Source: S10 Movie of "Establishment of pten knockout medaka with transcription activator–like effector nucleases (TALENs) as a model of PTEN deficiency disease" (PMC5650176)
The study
The authors use TALENs to mutate the two medaka (Oryzias latipes) PTEN genes, ptena and ptenb, cross the mutants, and examine embryos, PI3K-AKT signalling and the effects of drugs acting on this pathway. PTEN antagonises PI3K-AKT signalling.

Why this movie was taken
It belongs to the drug tests on double-knockout (ptena−/− ptenb−/−) embryos. This one double-knockout embryo was kept in 5 µM rapamycin, an mTOR inhibitor, for 96 h from 26 h post fertilisation. It is a single view of a whole embryo, apparently by transmitted light; no fluorescent marker or stain is mentioned, so colours are natural. Related embryos were photographed at 7 days post fertilisation, but the age in this movie is not stated. No clock or scale bar is visible in the first and last frames, and the frame interval is not given. Many frames are repeats (588 frames, about 76 distinct).

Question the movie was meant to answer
What is the state of the vessels and blood in a double-knockout embryo after rapamycin treatment?

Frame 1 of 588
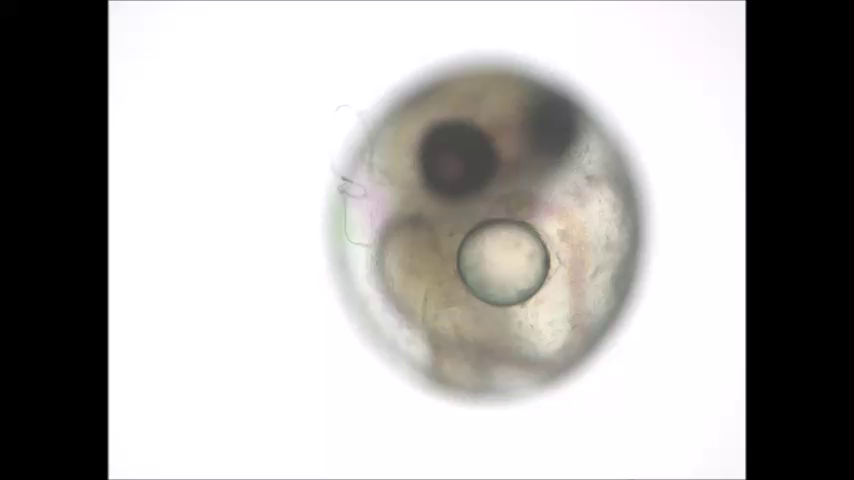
A medaka embryo is developing inside its chorion, with the head and two eyes at one end, the trunk and tail curving around the yolk, and a single large oil droplet within the yolk. In a normal embryo of this kind, the heart lies beneath the head and pumps blood through the body. The blood returns across the yolk surface in wide, thin-walled veins before re-entering the heart.

This embryo lacks both PTEN proteins, so PIP3 made by PI3K is poorly removed and AKT should be overactive. In zebrafish, losing both pten genes disturbs vessel growth and blood cell development. Rapamycin blocks mainly mTORC1, one branch downstream of AKT, so the movie tests whether quieting that branch is enough to restore vessels and circulation; AKT's other targets could stay overactive.

Organ formation is well advanced, since the retinal pigment epithelium is dense in both eyes and a thick body axis has formed. A diffuse haemoglobin-like tint runs as a band along the yolk flank, and a fainter one lies near the head-yolk junction. The band probably marks blood in a yolk vein, but pooled or leaked blood would look similar, and a still frame cannot show whether the heart beats or blood flows.

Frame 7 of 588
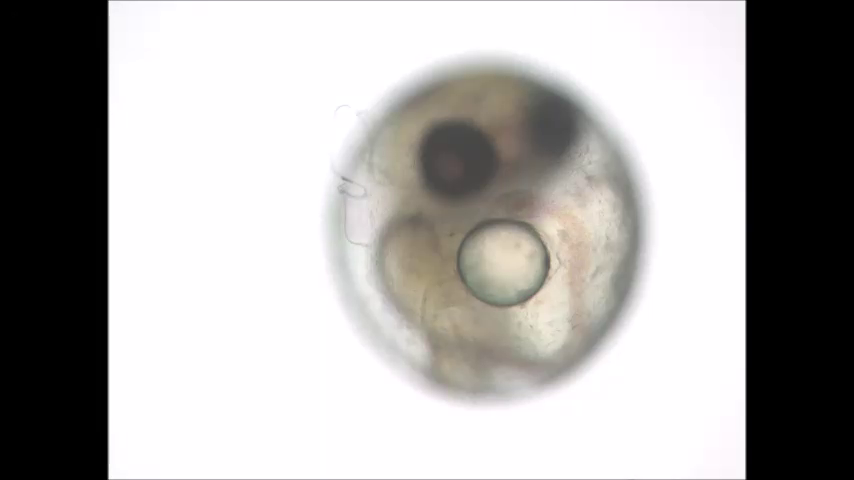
The embryo may be showing its first sign of a filling heart. The tissue between the eyes and the oil droplet, where a medaka heart normally lies, has a darker, redder patch than before, while the eyes, body axis and droplet stay in place. A chamber filling with red cells would darken locally like this without moving its neighbours. One change is not a beat, though, and tints elsewhere in the image also shift as the video compression settles, so the patch needs to lighten and darken repeatedly before I would call it pumping.

The haemoglobin-like band along the yolk flank keeps its position and width. That fits blood held in a yolk vein, but a vessel with steady flow and a stagnant pool look alike when single red cells cannot be resolved. Whether rapamycin has left this mutant with a working circulation is therefore still open.

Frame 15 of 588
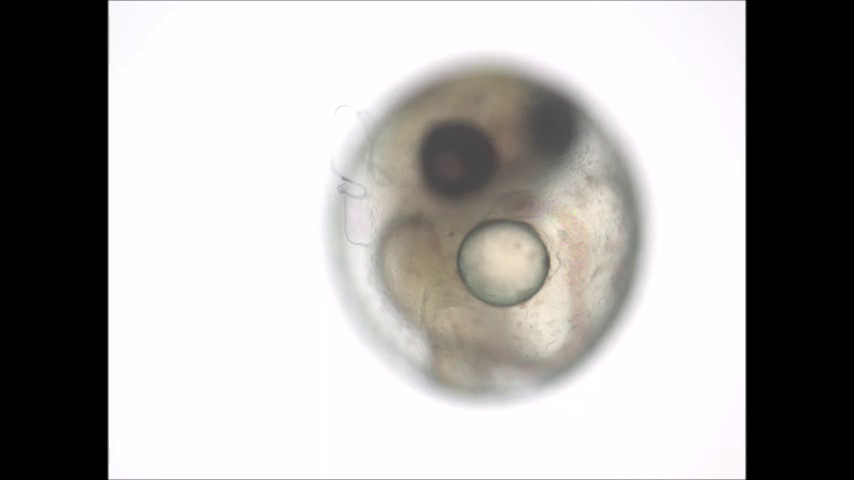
Blood is probably streaming through the yolk vein, and only now is the image sharp enough to show it. The haemoglobin-tinted band resolves from a smooth wash into a fine, changing grain of mixed hues, which bends with the vein toward the reddish patch between the eyes and the oil droplet, while the yolk beside it keeps one stable texture. The colour exposures within each picture were apparently taken at slightly different moments, so red cells that shift between them would leave such specks, whereas still cells would not. The earlier smoothness probably came from the blurred opening images rather than from stationary blood.

No single cell can be followed, so flow toward the heart is expected from the anatomy rather than seen. The patch in the heart region dulls from red to dusky while the pink at the vein's heart end gives way to speckle. Blood shifting between vein and heart could do this, but one change is not yet a heartbeat.

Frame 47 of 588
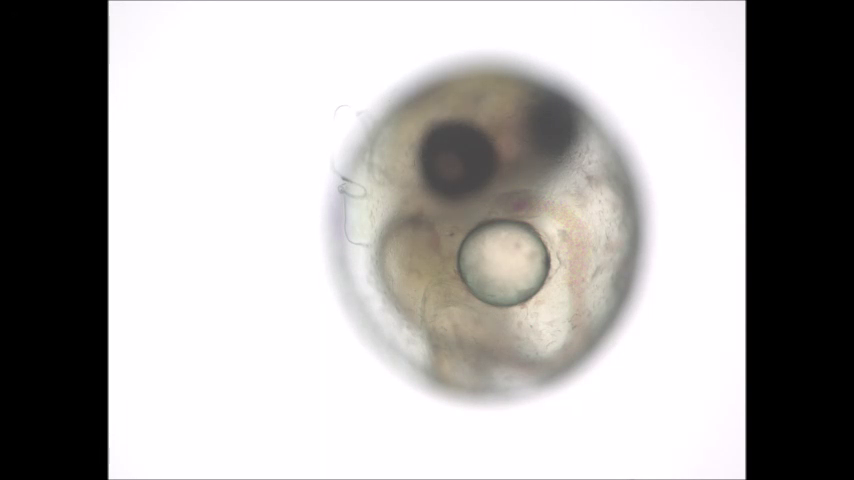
Red cells are probably moving in the yolk vein, and the heart region holds blood in a compact spot. The vein is filled with a grain of mixed hues that is renewed from picture to picture inside unchanged borders, while the texture of the neighbouring yolk stays fixed. Haemoglobin alone would not give mixed hues, but cells displaced between the colour exposures of one picture would. The paper's wild-type embryo (S1 Movie) shows the same grain in its yolk vein, and the dark blood pools of its untreated double mutant (S3 Movie) do not, so moving blood is a better reading than compression.

Within the chamber-like structure between the eyes and the oil droplet, the haemoglobin tint draws into a small spot in the yolk-facing part, spreads slightly and tightens again. No contraction of the wall can be read from this. The clear space beside the trunk, inside the chorion, also changes hue, so something may be moving there too.

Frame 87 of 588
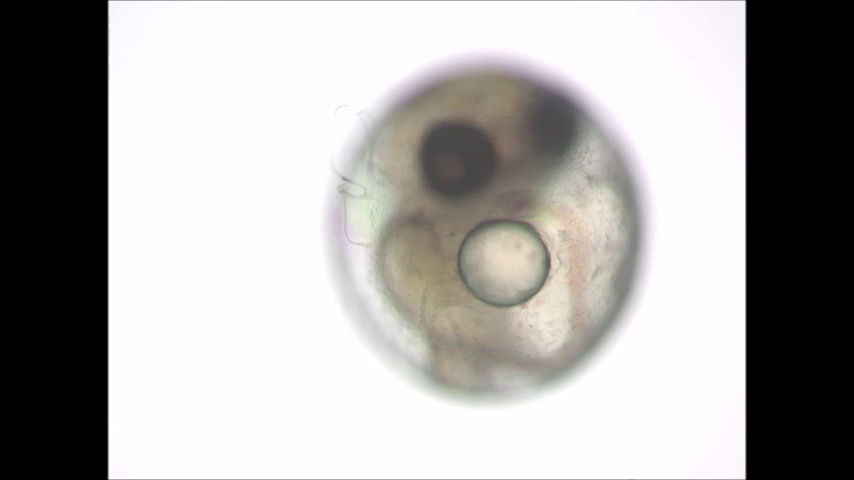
The embryo keeps blood in the heart region, and this blood is probably being moved. The spot in the yolk-facing part of the chamber-like structure stays compact and turns purplish, while the strip between it and the yolk vein takes on a greenish tint by the end of the interval. Neither hue is natural for blood. Tissue or blood that lies in different places during the separate colour exposures of one picture would give both, as the pumping heart does in the paper's wild-type film. The outline of the chamber hardly changes from one picture to the next, so a contraction of the wall is not resolved.

The yolk-vein band keeps its course and width, and its mixed-hue grain keeps changing, so cells still appear to move within it, with no new pooling beside it. The head and trunk do not twitch, so body movement does not produce these changes.

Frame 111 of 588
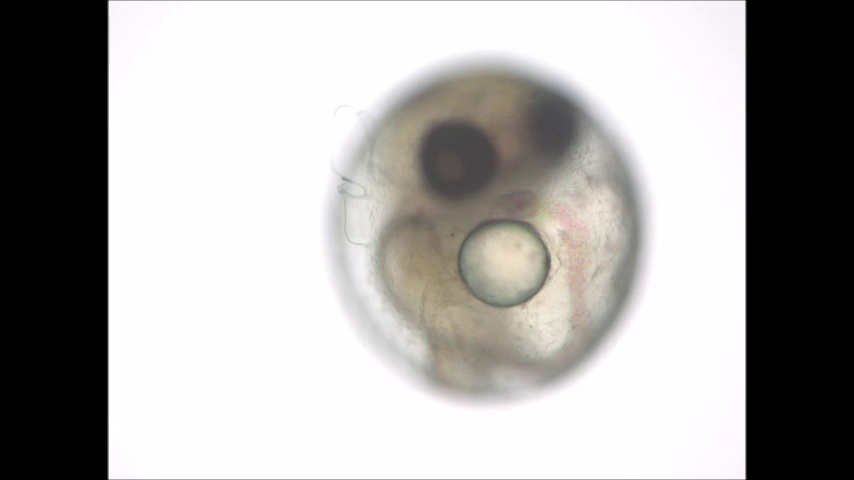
Blood is probably gathering where the yolk vein meets the heart. The vein's heart end grows pinker, while the spot in the yolk-facing part of the chamber softens and the strip between them stays greenish. An approaching charge of red cells would deepen the tint at the inflow first, before it reaches the chamber. The separate colour exposures catch this blood at different points, so the hues at the junction disagree.

The vein keeps its course and width, and its mixed-hue grain continues to change, which fits red cells moving through it better than blood backed up behind a stalled heart. The chamber outline again shows no clear contraction, so the beat can be inferred from the blood but not seen in the wall. The clear space beside the trunk loses some of its tint without the spot disappearing, so the two do not change as one.

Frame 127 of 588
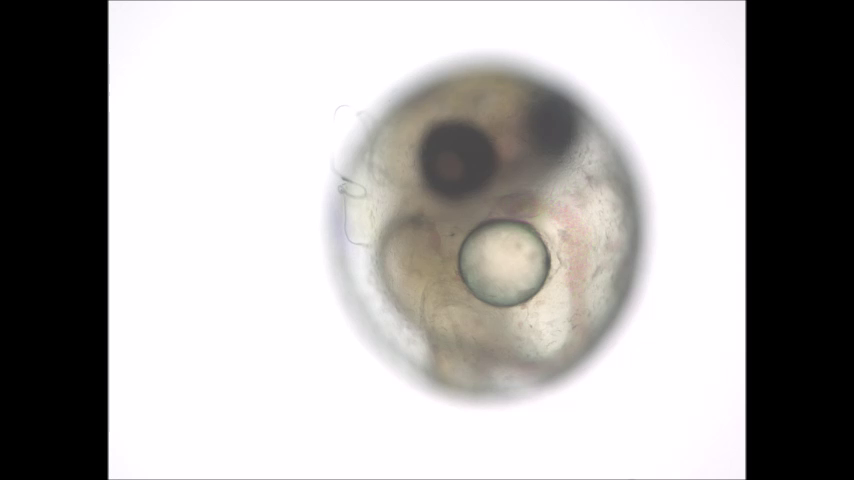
The heart region loses its compact spot of blood: the spot weakens through the interval and ends as a diffuse dusky tint inside the same faint chamber-like outline, while the heart end of the yolk vein stays pink. Red cells leaving this part of the chamber, with more waiting at the inflow, would give this pattern. It is probably one phase of a heartbeat, although a single fade cannot show a rhythm and the wall is not seen to shorten.

The yolk vein keeps its course and width, with no new pooling, and its grain of mixed hues goes on changing. Red cells in this rapamycin-treated mutant therefore still appear to be moving toward or past the heart, although no single cell can be followed to give a direction or speed.

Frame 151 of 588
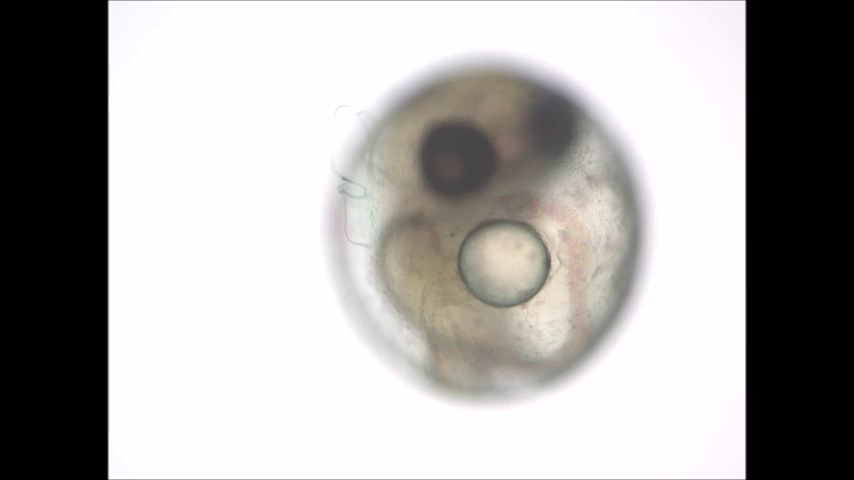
The heart chamber has probably been caught emptied in one exposure while blood stands at its inflow. The middle of the chamber-like structure loses its red and turns faintly greenish, and a pink edge remains toward the yolk vein, whose heart end is also pink, so the tint runs almost unbroken from vein to chamber. A greenish middle is what remains when one colour exposure finds little blood there and the other exposures find more, so it points to blood or wall moving within the time of a single picture.

The chamber outline is not seen to shrink, so contraction is inferred rather than observed. The vein keeps its width and course, with no pooling around it, and its grain is still renewed from picture to picture. This rapamycin-treated mutant therefore has a continuous blood-filled route to the heart in which the red cells are probably moving.

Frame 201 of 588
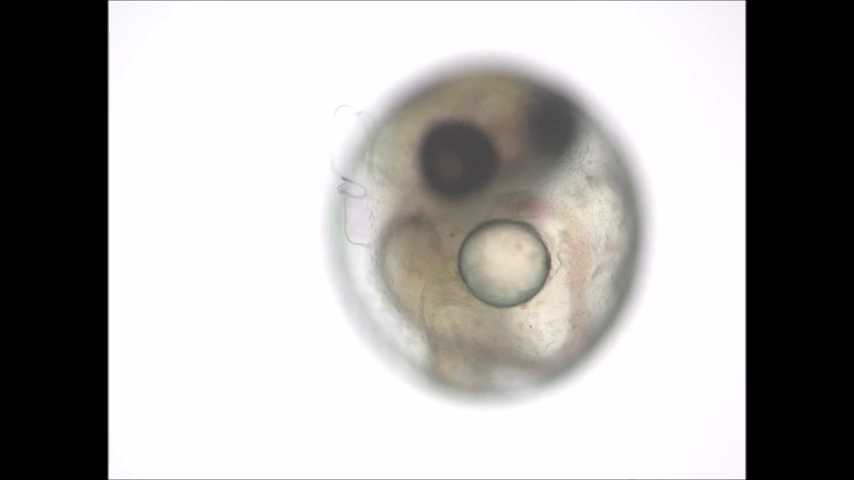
Blood is probably entering the heart from the yolk vein. The pink at the inflow draws into a stronger spot at the vein-facing edge of the chamber-like structure by the end of the interval, while the stretch of vein behind it becomes paler and the middle of the chamber stays dusky. The tint thus shifts from vein toward chamber, as a charge of red cells would when the inflow empties into the heart.

The shift is slow and smooth over many pictures, yet hues still disagree within each picture. This combination is expected if the pictures fall at almost the same phase of a much faster beat, so the slow advance may be the beat seen stroboscopically; strobing can also reverse the apparent direction. The chamber wall itself is not resolved contracting. The yolk vein keeps its width and changing grain, without pooling, so blood held at a stalled heart is less likely than moving blood.

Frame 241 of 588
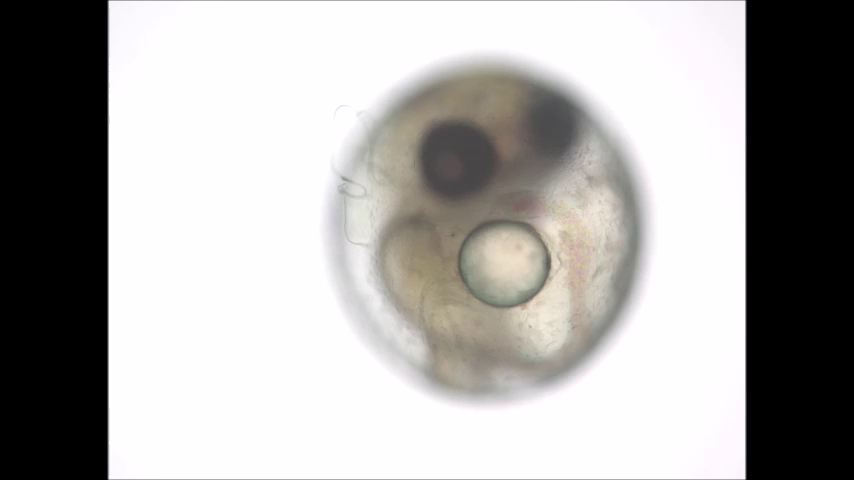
Blood probably passes from the heart's inflow into the chamber itself. At first the chamber-like structure is dusky with a pink edge toward the yolk vein; its middle then reddens into a compact spot while that edge fades, most clearly at the end. This continues the advance from vein to inflow, so the haemoglobin tint has now travelled the whole route a venous return should take.

Because the pictures probably sample a faster beat at nearly the same phase each time, this gradual filling is likely a slowed view of many beats rather than one long filling, and the apparent direction depends on that sampling. The chamber outline does not visibly expand. The tint beside the trunk steps between hues without following the spot, so the two are not driven together.

The yolk vein keeps its course and width, with no new pooling, and its mixed-hue speckle is the sign expected from red cells on the move.

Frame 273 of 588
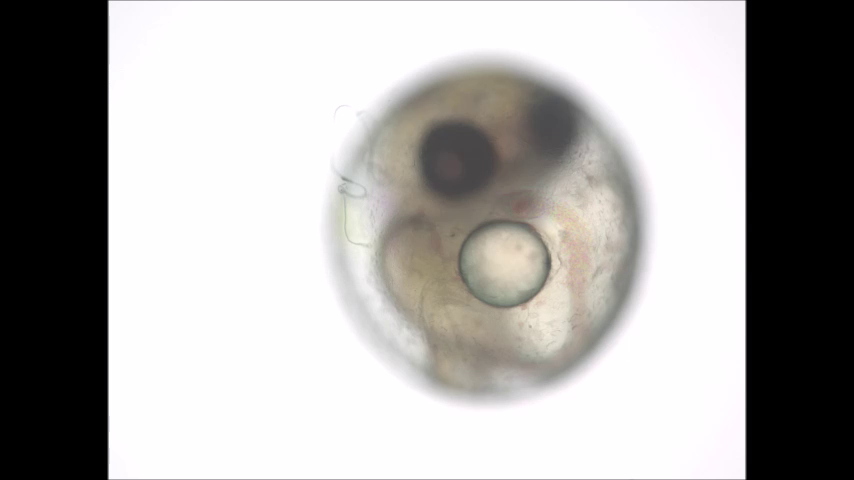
Blood that appeared to enter the heart chamber remains visible there, in the same part of the chamber-like structure, softening slightly and then sharpening. If the heart beats almost in step with the pictures, each picture catches the chamber close to the same moment of its cycle, so blood would seem to linger even in a heart that is pumping well. A steady outline and a lasting spot therefore do not show a weak or stalled heart.

The inflow beside it changes meanwhile from pink to speckled and yellowish, so the colour exposures now disagree there instead, as they would with blood still shifting at the vein's heart end. The yolk vein keeps its course and width, with no pooling, and its grain is renewed from picture to picture. Red cells in this rapamycin-treated mutant probably continue to move; the wall's contraction is still not resolved.

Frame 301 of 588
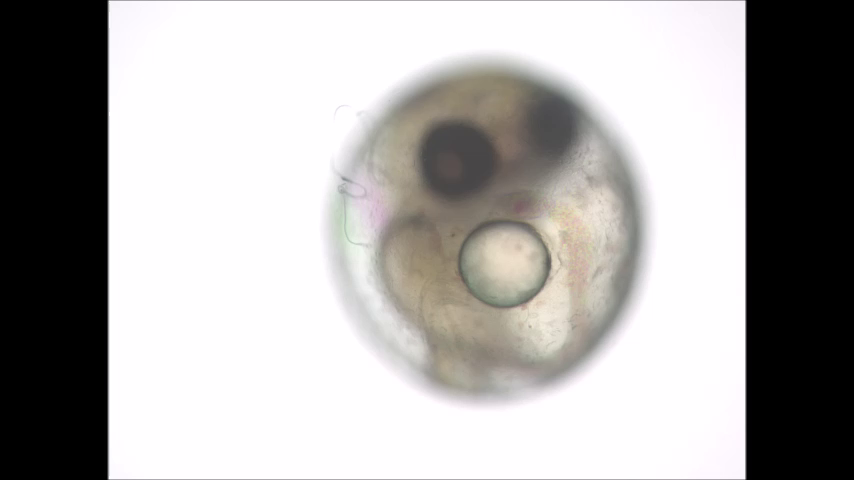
The heart chamber still shows its spot of blood, but the spot turns from red toward purple while the vein's heart end becomes yellower and more speckled. These paired hues are best explained by blood in motion: the colour exposures within a picture meet different amounts of blood at the chamber and at the inflow, and the phase they catch is drifting slowly. The purple cannot be read as haemoglobin losing oxygen, nor the yellow as blood draining away.

The chamber outline keeps its size, which is expected if successive pictures fall near the same phase of the beat and so says little about its strength. The yolk vein keeps its course, width and changing grain, with no new pooling, so red cells probably go on streaming in this rapamycin-treated mutant. Their direction and speed cannot be measured.

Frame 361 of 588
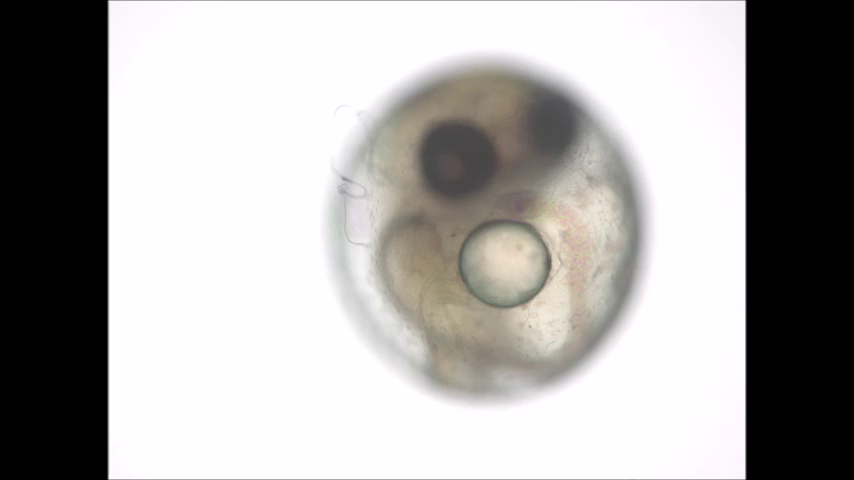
The heart continues slowly through the same apparent cycle. The blood spot keeps a purplish cast in the same part of the chamber, strengthens briefly late in the interval and then dulls, while the vein's heart end changes from yellowish to pinker. Blood returning to the inflow while the chamber still looks filled would give this order, and the first part of the movie passed through a similar state before the spot faded.

The purplish cast reflects where the blood was during each colour exposure and cannot report oxygenation. The clear space beside the trunk loses its tint while the spot stays, so the two changes are separate; an out-of-focus pectoral fin moving there is possible, but no fin outline is resolved.

The yolk vein keeps its course and width without new pooling, and its grain goes on being renewed, so moving blood remains a better reading than blood retained by a stalled heart.

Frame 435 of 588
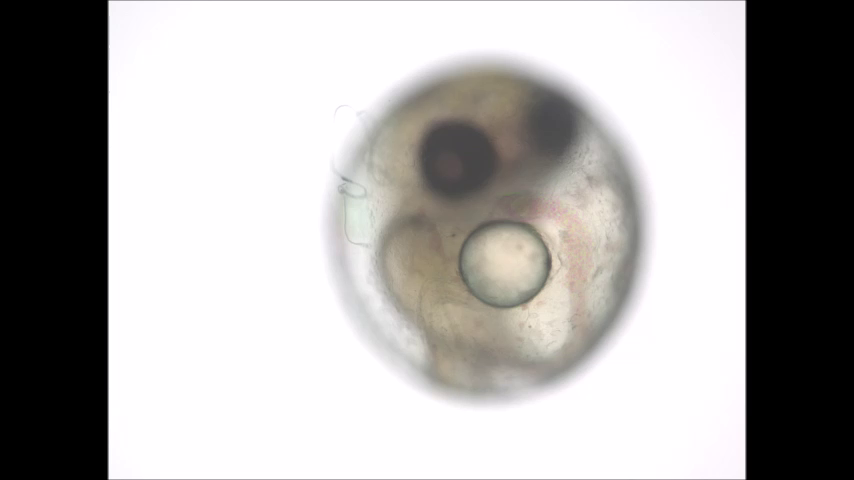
The heart repeats its earlier sequence, so it is probably beating. The purplish spot spreads and fades, a greenish strip appears where chamber and yolk vein meet, and the vein's heart end then turns a stronger pink that reaches the chamber's edge. The same order led to the same state about 280 frames earlier, and such a regular return is what a pump should give and a stalled heart should not.

The beat is probably much faster than it looks. The blood changes lag by about a third of a cycle from one colour exposure to the next within a picture, so each picture spans close to one whole beat and successive pictures show it almost frozen. This also explains why the chamber outline hardly changes. The greenish middle marks blood or wall that moved between exposures.

The yolk vein keeps its course, width and changing grain without pooling, so this rapamycin-treated mutant probably has moving blood as well as a beating heart.

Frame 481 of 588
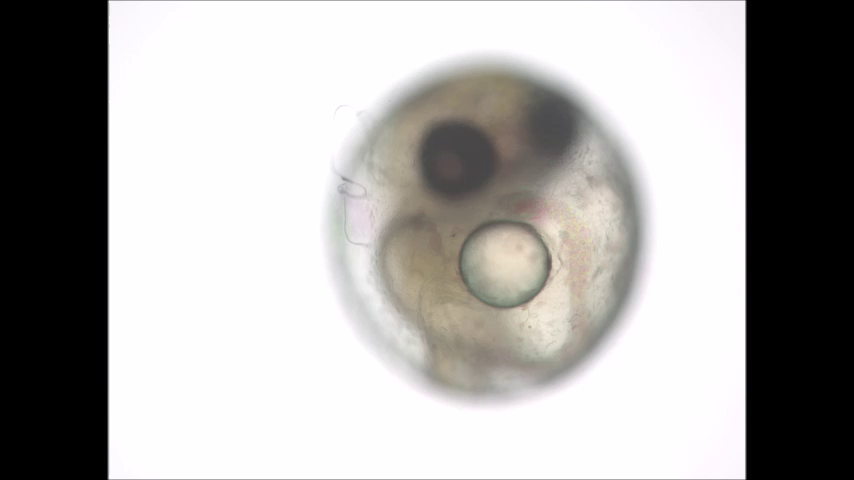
Blood again moves from the yolk vein to the heart's inflow. The broad pink at the vein's heart end draws into a compact spot at the edge of the chamber-like structure and then spreads slightly into the chamber, while the stretch of vein behind it becomes paler and more speckled. The same sequence followed the previous fading of the spot, and at a similar interval, so the heart is probably filling in a regular rhythm rather than holding a fixed pool.

The clear space beside the trunk also changes hue, but in abrupt steps that do not match the smooth heart cycle, so it need not share a cause; an out-of-focus fin moving there is a guess. The chamber wall is still not seen contracting, as expected when pictures fall near one phase of the beat. The yolk vein keeps its course and width, and its changing mixed-hue grain fits red cells in motion.

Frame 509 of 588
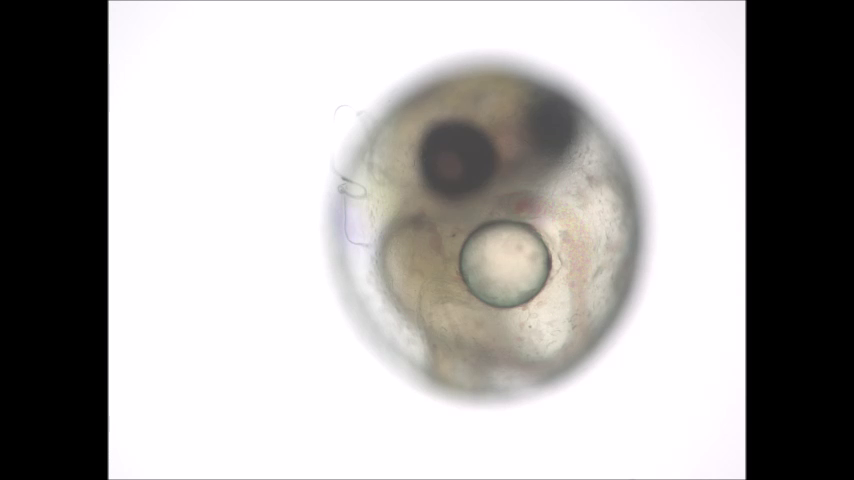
Blood probably continues from the heart's inflow into the chamber. The pink fringe toward the yolk vein fades, and the spot tightens into a compact patch just inside the chamber-like structure. This is the same step, in the same order, as in the previous cycle about 275 frames earlier, so a regularly beating heart explains it better than a chance shift of retained blood. The apparent slowness is likely stroboscopic, and for that reason the direction of travel is supported by anatomy more than by the pictures.

No emptying follows within the interval and the chamber outline keeps its size, neither of which argues against pumping when each picture catches nearly the same phase. The yolk vein keeps its course and width, with no new pooling, and its mixed-hue speckle is still renewed from picture to picture, so red cells in this rapamycin-treated mutant probably keep moving.

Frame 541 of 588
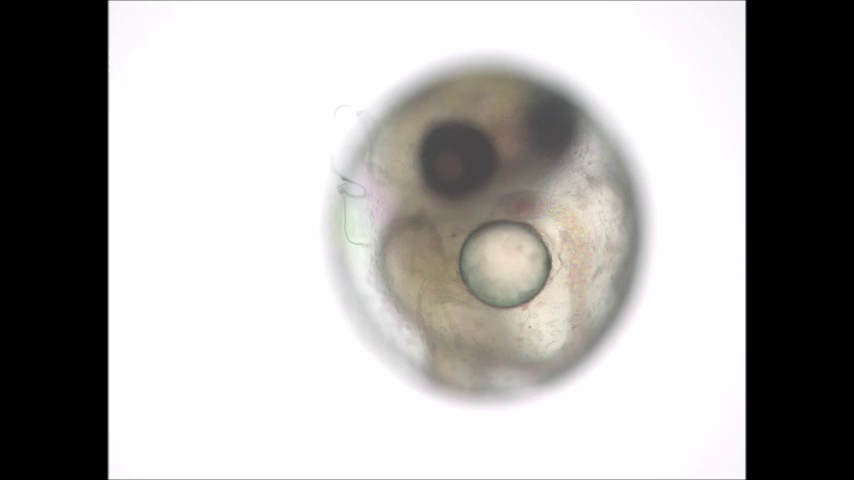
The heart passes through the filled-looking phase of its apparent cycle again. The compact spot stays in the same part of the chamber and dulls only slightly, while the last pink between chamber and vein gives way to yellowish, mixed-hue speckle. The chamber and inflow looked alike about 275 frames earlier, so this is probably the same moment of the beat sampled again rather than blood left behind by a weak heart.

The tint in the clear space beside the trunk changes abruptly in the meantime while the spot persists, which again separates the two. The outline around the spot neither shrinks nor swells between pictures, so wall movement remains unresolved.

The yellowish speckle at the inflow is not draining: the yolk vein keeps its course and width, with no new pooling, and its grain keeps changing as moving red cells would make it.

